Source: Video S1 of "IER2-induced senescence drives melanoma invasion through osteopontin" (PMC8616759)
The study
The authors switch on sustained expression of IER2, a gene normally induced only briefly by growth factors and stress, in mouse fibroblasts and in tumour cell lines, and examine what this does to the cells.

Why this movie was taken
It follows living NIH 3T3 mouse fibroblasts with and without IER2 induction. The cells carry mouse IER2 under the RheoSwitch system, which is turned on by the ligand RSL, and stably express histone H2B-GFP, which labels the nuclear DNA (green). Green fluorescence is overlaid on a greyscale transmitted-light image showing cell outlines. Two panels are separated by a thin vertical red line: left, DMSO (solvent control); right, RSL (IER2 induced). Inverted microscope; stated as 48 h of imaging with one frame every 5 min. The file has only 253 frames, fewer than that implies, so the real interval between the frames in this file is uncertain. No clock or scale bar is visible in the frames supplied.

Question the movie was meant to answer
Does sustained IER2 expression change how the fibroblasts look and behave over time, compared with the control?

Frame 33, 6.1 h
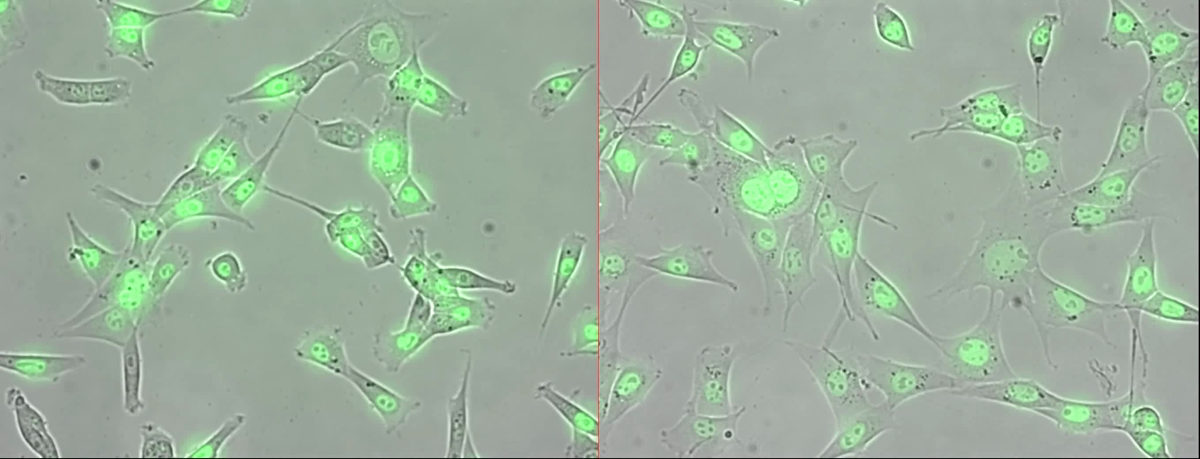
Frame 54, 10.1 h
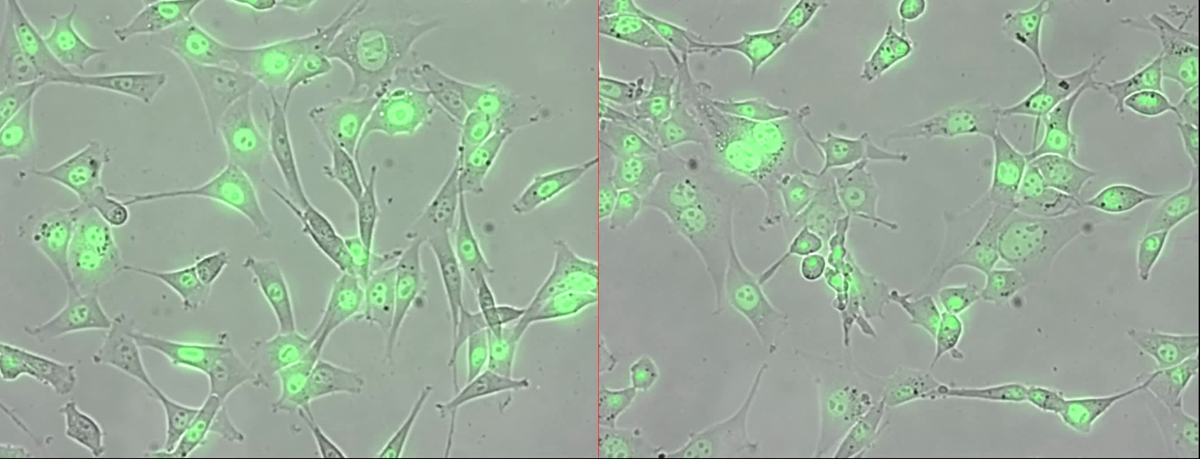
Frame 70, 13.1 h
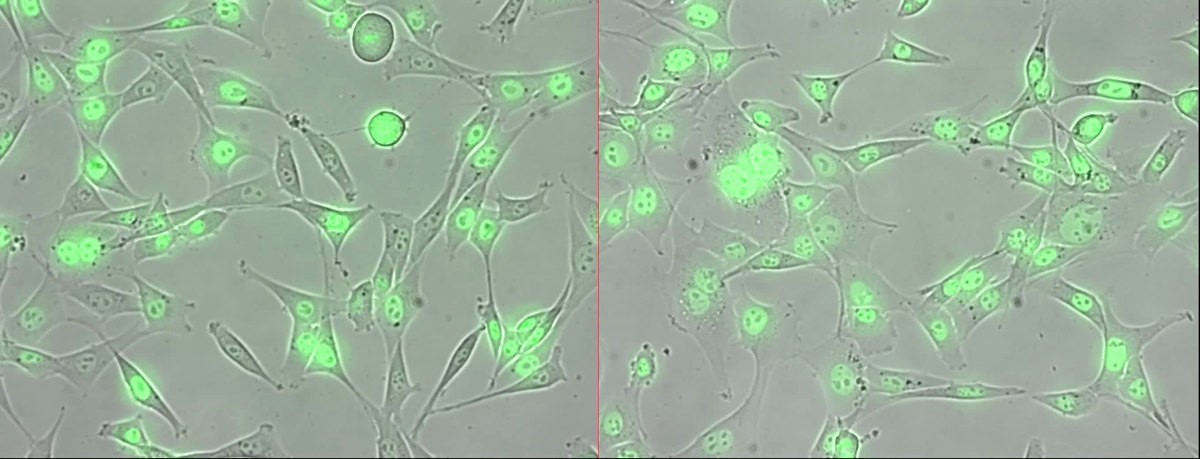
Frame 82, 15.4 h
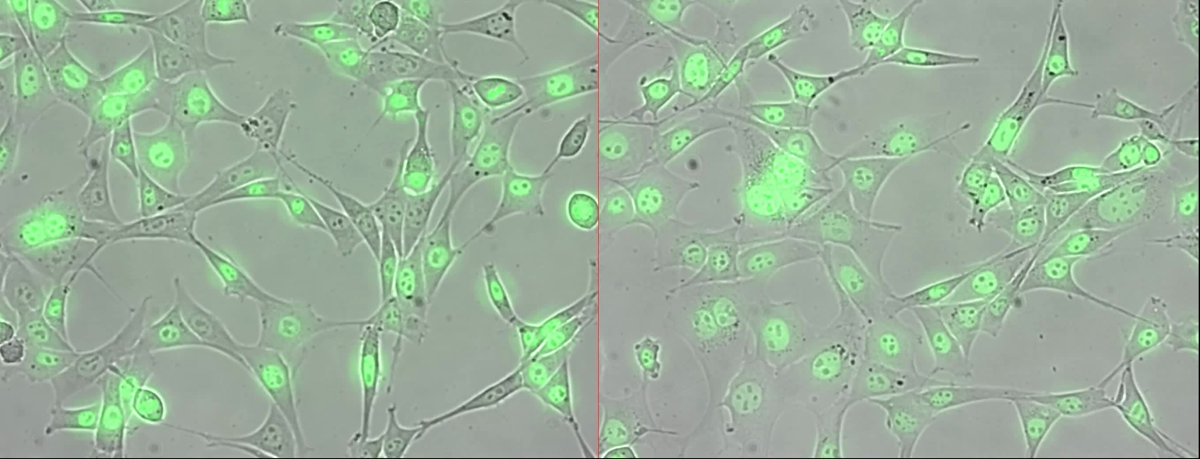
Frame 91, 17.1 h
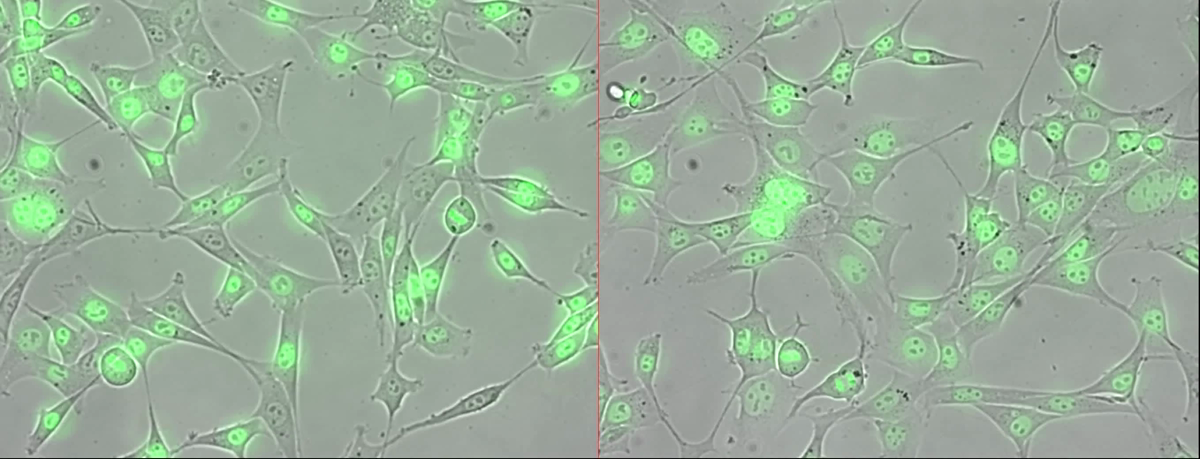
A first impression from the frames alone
The giant cell contracts three times at cell-cycle-like spacing without dividing: possible abortive or endomitotic cycles. Seen: the giant cell draws in at about 1-2 h, 18.3-20.6 h and 33.5-34.3 h, then respreads each time as one cell with no furrow. The nuclear outline differs after each episode: two nuclei after the first, crowded and lobed after the second, two smooth, separate, near-equal nuclei after the third. The notes judged each contraction alone and called it nuclear stacking. Together, the spacing of about 17 h and then 15 h is close to the control doubling time of about 18 h. Inference: the cell may still run a cycle oscillator that triggers mitotic-like contraction while chromosome condensation or cytokinesis fails, so it would re-replicate DNA. Three events in one cell could be chance, no condensed plate was seen, and the cell was already giant at 0 h, so this is not evidence for IER2.

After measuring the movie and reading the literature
Giant cell's contractions are mostly not failed divisions
One giant two-nucleus fibroblast pulls in and respreads three times without dividing, but in two of the three episodes its nucleoli stay visible, so those two look like ordinary shape changes and not failed rounds of the cell cycle; the first episode stays undecided.

What could not be tested comes first. Whether this cell re-replicated its DNA cannot be measured, because about half its nuclear pixels are saturated, and the movie has no cell-cycle or envelope marker. The cause of the contractions is untested.

A large fibroblast in the IER2-induced panel draws in three times without dividing. The first reader asked whether it was running failed cell cycles.

The contractions are real: darkening of the nuclear region, a proxy for a thickening cell, marks three episodes near frames 2-18, 93-113 and 174-184. No furrow forms in any. But the episodes are unlike each other. The first is complete rounding with retraction fibres. The second is a stretched retraction while the cell travels about 107 pixels. The third is a brief angular pull-in. Two nuclear outlines exist at frame 1 and two at the end; the apparent remodelling is overlap.

A cell entering ordinary mitosis loses its nucleoli and nuclear outline. Two binucleate cells that divide here show this, and their frame-to-frame nuclear texture correlation falls to about 0.4-0.55. In 2 of 3 episodes the giant's nucleoli stay visible. One nucleus in each keeps its correlation: 0.80-0.92 in episode 2, and 0.67 or more apart from one frame at 0.50 in episode 3. The partner nuclei do not pass: one falls to 0.46, the other stays at 0.41-0.67. Overlap probably explains this but is not proven. A larger patch gives lower dips, to 0.58 and 0.49, and the measure missed one of three known divisions. The claim therefore rests mainly on nucleoli seen by eye.

So episodes 2 and 3 were probably not open mitoses. Interphase contraction, a known behaviour (PMC10165398), is the inferred reading. Of three other giants followed while contracting, one did not divide and stayed contracted for about 40 frames; two divided. Contraction in giants is therefore often mitotic here, and my conclusion covers only this cell.

Episode 1 remains open. Nucleoli cannot be seen at frames 3-14, forward and backward tracking disagree, and saturation would hide a plate, as it did in a bright DMSO cell that then divided. Failed cytokinesis there is roughly 40% likely. Even so, one candidate mitosis and two probable non-mitotic contractions do not make a rhythm.

The paper uses this video for division abnormalities and possible incomplete cytokinesis, and plots >4N cells; what I read of it does not describe these contractions. The cell was giant and binucleate at frame 1, so it says nothing about IER2.

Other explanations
1) Abortive mitosis or endomitosis with nuclear breakdown in all three episodes, about 5%. For: two gaps roughly as long as a cell cycle; no furrow; giants elsewhere enter mitosis. Against: nucleoli persist in 2 of 3 episodes; the shapes differ; two intervals in one cell give no statistical support for a rhythm; another RSL giant stays contracted from about frame 178 to 220 (about 8 h nominal) with nucleoli visible and does not divide (n = 1).

2) Episode 1 alone is a mitosis with failed cytokinesis, about 40%. For: full rounding with retraction fibres; nucleoli not discernible at frames 3-14; forward correlation 0.37-0.49 at frames 7-9; two nuclei with clear nucleoli afterwards and segmented area rising from about 1,550 to about 2,050 over frames 20-61. Against: two nuclei before and after; curved lines at frames 8-9 look like touching nuclear borders; backward tracking gives 0.71-0.87, which conflicts with the forward result. Saturation hides any plate, as in a DMSO cell that did divide.

3) Classic endomitosis inside an intact envelope, or endoreplication unrelated to the contractions: not excluded, because DNA cannot be measured. The area rise could be growth, flattening or less overlap.

4) Handling response at the start of the movie for episode 1: possible, untested.

5) Artefact: unlikely; frame differences are smooth and the contractions are seen in transmitted light.

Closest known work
NEAREST, opened: PMC10165398. Interphase HeLa cells actively round by actomyosin after partial loss of adhesion, leaving retraction fibres, superficially like mitotic rounding. Same: rounding without mitosis. Differs: enzymatic detachment, ordinary cells. Left as new: only that one binucleate giant 3T3 cell did something similar unprompted; no new mechanism.

PMC9957731 (opened): FUCCI and H2B time-lapse of polyploid giant cancer cells shows multipolar and restitution endomitosis, including repeated events in one cell. Same: the mechanism proposed by the first reader. Differs: cancer organoids, nuclear-envelope breakdown recorded.

PMC2669054 (opened): myxofibrosarcoma cells round, lose nucleoli, form a plate and become multinucleate by failed cytokinesis. Differs: clear mitosis.

PMC3208627 (opened): most binucleate tetraploid cells, including MEFs, enter mitosis; in tetraploid 3T3 cells some mitoses are multipolar. Matches the dividing binucleate controls here. Differs: drug-induced binucleation.

PMC12316910 and PMC7619399 (not opened; abstracts): p53-dependent bypass of mitosis.

PMC8616759 (source, searched by keyword): no mention of these contractions.

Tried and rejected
Integrated H2B-GFP step test: rejected, about 43-63% of nuclear pixels saturated. Out-of-focus halo as a DNA proxy: rejected, it follows focus and neighbours and falls over time. Green-minus-red texture as chromatin: rejected, at saturation it is inverted transmitted light. Texture correlation as a general mitosis detector: only partly valid, 2 of 3 known divisions detected and 2 of 4 nuclei in episodes 2-3 passing. First tracking script ran out of memory. The first reader's control doubling time of 18 h was not re-measured. RSL giant at lower right (frames 132-161): rounded and split into three masses, a real multipolar division, so mitosis in a giant cell can be recognised in this movie.

